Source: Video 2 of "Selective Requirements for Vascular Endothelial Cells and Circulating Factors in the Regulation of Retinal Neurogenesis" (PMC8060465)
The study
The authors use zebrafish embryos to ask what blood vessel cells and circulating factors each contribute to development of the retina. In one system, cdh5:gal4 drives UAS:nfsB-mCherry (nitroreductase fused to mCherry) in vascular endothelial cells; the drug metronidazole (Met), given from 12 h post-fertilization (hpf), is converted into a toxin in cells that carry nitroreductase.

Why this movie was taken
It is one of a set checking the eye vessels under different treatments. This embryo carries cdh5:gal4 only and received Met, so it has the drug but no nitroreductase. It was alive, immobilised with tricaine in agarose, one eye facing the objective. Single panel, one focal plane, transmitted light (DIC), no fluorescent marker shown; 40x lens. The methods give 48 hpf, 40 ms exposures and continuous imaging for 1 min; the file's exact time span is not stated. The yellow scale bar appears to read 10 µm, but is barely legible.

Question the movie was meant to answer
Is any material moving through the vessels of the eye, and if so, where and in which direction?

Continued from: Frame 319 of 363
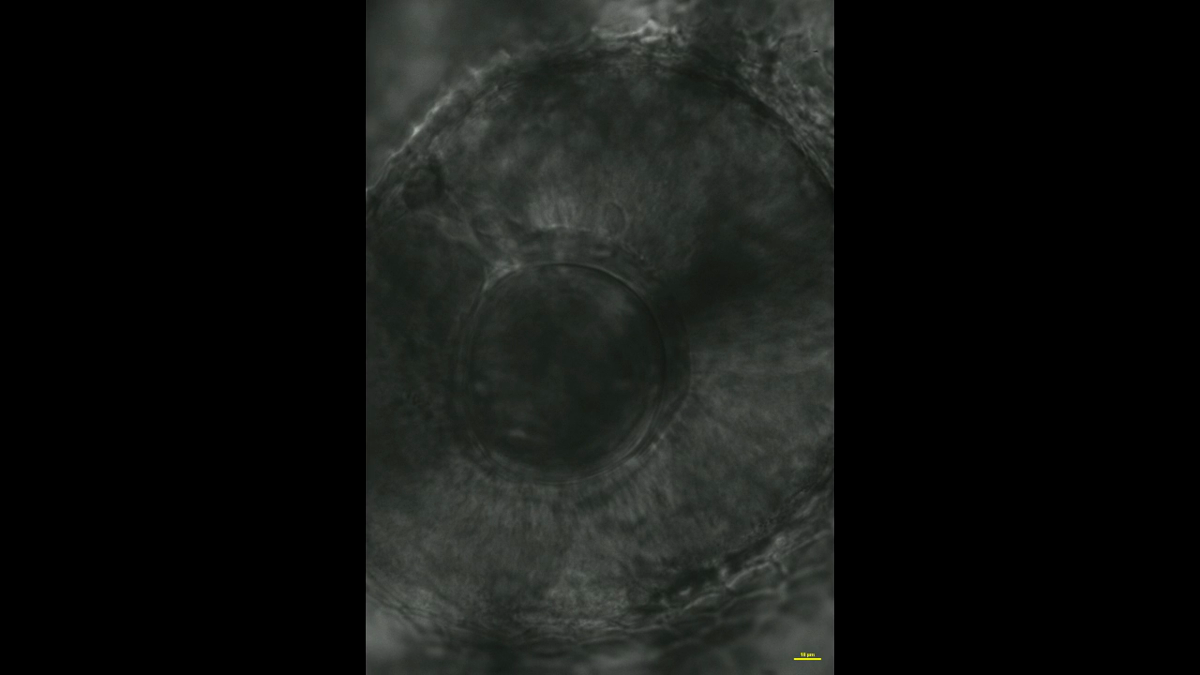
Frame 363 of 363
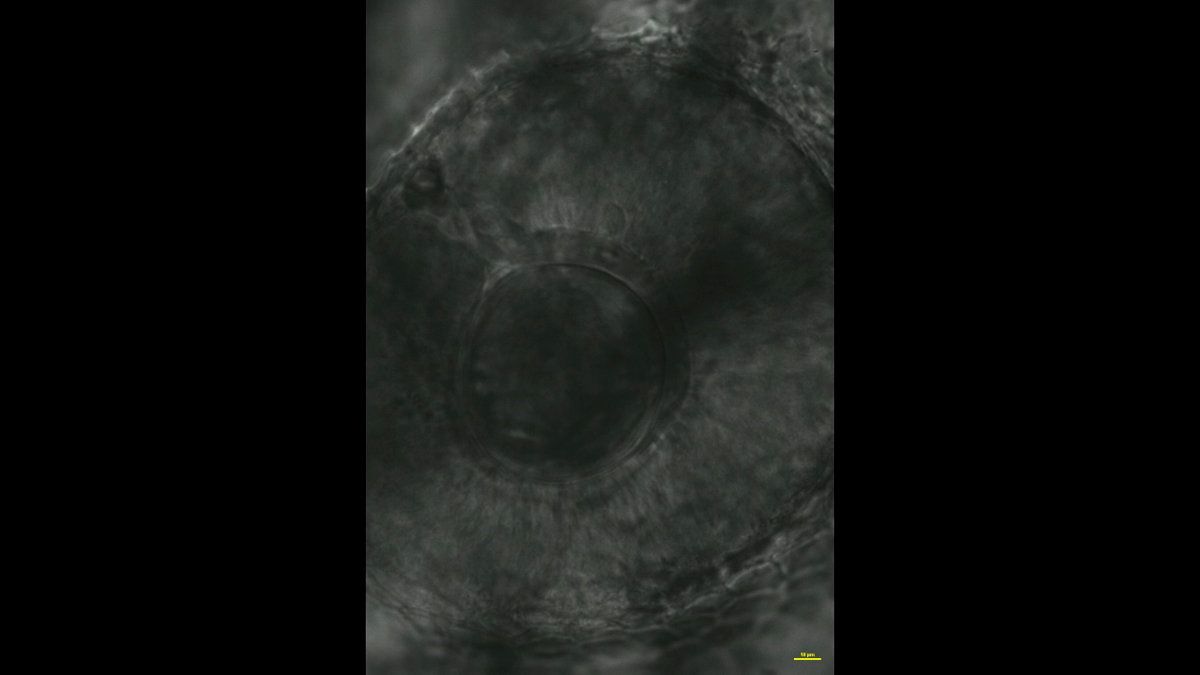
Blood cells keep moving through the eye's vessels to the end of the movie, so the drug-only embryo remains perfused. The presumed fissure vessel goes from a dark lumen to a compact, dark-rimmed profile with a pale band inside, close to forms seen before, at unchanged calibre. That fits successive cells passing one place.

On the lens rim the file of cells slows to about 1 µm per new image, roughly half its earlier pace or less, but it never reverses. No new cells enter opposite the fissure for a while. Then bright spots reappear near that margin and again advance toward the fissure's side. In the hyaloid branch the last of a group drains into the fissure, and one more dark-edged cell starts along it. The superficial route keeps delivering cells from the eye margin to the lens rim and outward across from the fissure.

Two hyaloid paths therefore drain toward the fissure, probably to the hyaloid vein, and a faster superficial route crosses the rest of the eye. The supplying hyaloid artery is not clearly seen. Lens and retina remain intact, with no visible harm from metronidazole alone.

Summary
The heart drives blood cells through a connected set of vessels in this drug-only embryo, and flow continues from frame 1 to 363 (about a minute if the methods' duration applies). Two hyaloid paths, one in the space between lens and retina and one along the lens rim from opposite the fissure, carry cells toward the presumed choroid fissure. The vessel at its outer end keeps its calibre while its filling turns over. A faster superficial route enters at the eye margin, about a third of the way round from the fissure, follows the lens rim, turns outward across from the fissure and continues along the outer margin.

The eye does not measurably shift, and the retina beside these paths stays steady. The control movie with DMSO shows similar moving channels; the movie with both transgenes and metronidazole shows none. Lens and retina remain intact, so metronidazole alone causes no visible harm here.

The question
The movie answers largely yes. Single cells can be followed along the hyaloid paths toward the fissure, for example at frames 66–90 beside the lens and 303–315 on its rim. If the bar is 10 µm, typical steps per new image (about every third frame) are 5 µm between lens and retina, 2 µm on the rim and 11 µm in the superficial inflow; over a minute that means about 10, 4–5 and 23 µm/s. Peripheral hyaloid vessels normally drain to the hyaloid vein, which leaves by the fissure, and superficial blood enters by a nasal vessel and leaves by dorsal and ventral ones (PMC4406013). The directions fit.

Still open are the hyaloid artery, which is not clearly seen, flow within the fissure itself, where the outward heading is weakly supported, and vessel names, which rest on position and direction without an endothelial marker.

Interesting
1. Cell-free stretches travel along the superficial route. One leaves the inflow vessel empty near frame 195, the lens rim near 205, the outgoing vessel near 215 and the outer margin near 235; an earlier one follows the same order. Plasma between groups of cells would do this. Confidence is high for the order, moderate for the cause. Faster imaging of gata1-labelled red cells with a plasma dye would test it.

2. A pale body sits at the outer margin around frames 163–205 while other cells pass, then creeps downstream until about 231. The quiet that follows is the travelling gap, not proof of a blockage. It could be a red cell held at the wall or a white cell; confidence in its identity is low. A macrophage or neutrophil reporter would separate these.

3. Hyaloid pace varies by path: the row beside the lens slows around frames 243–276, the rim cells around 316–345. Crowding where branches join at the fissure, or changes in heart output, could cause this. Confidence is moderate for the slowing, low for the cause. Recording heart and eye together would test it.

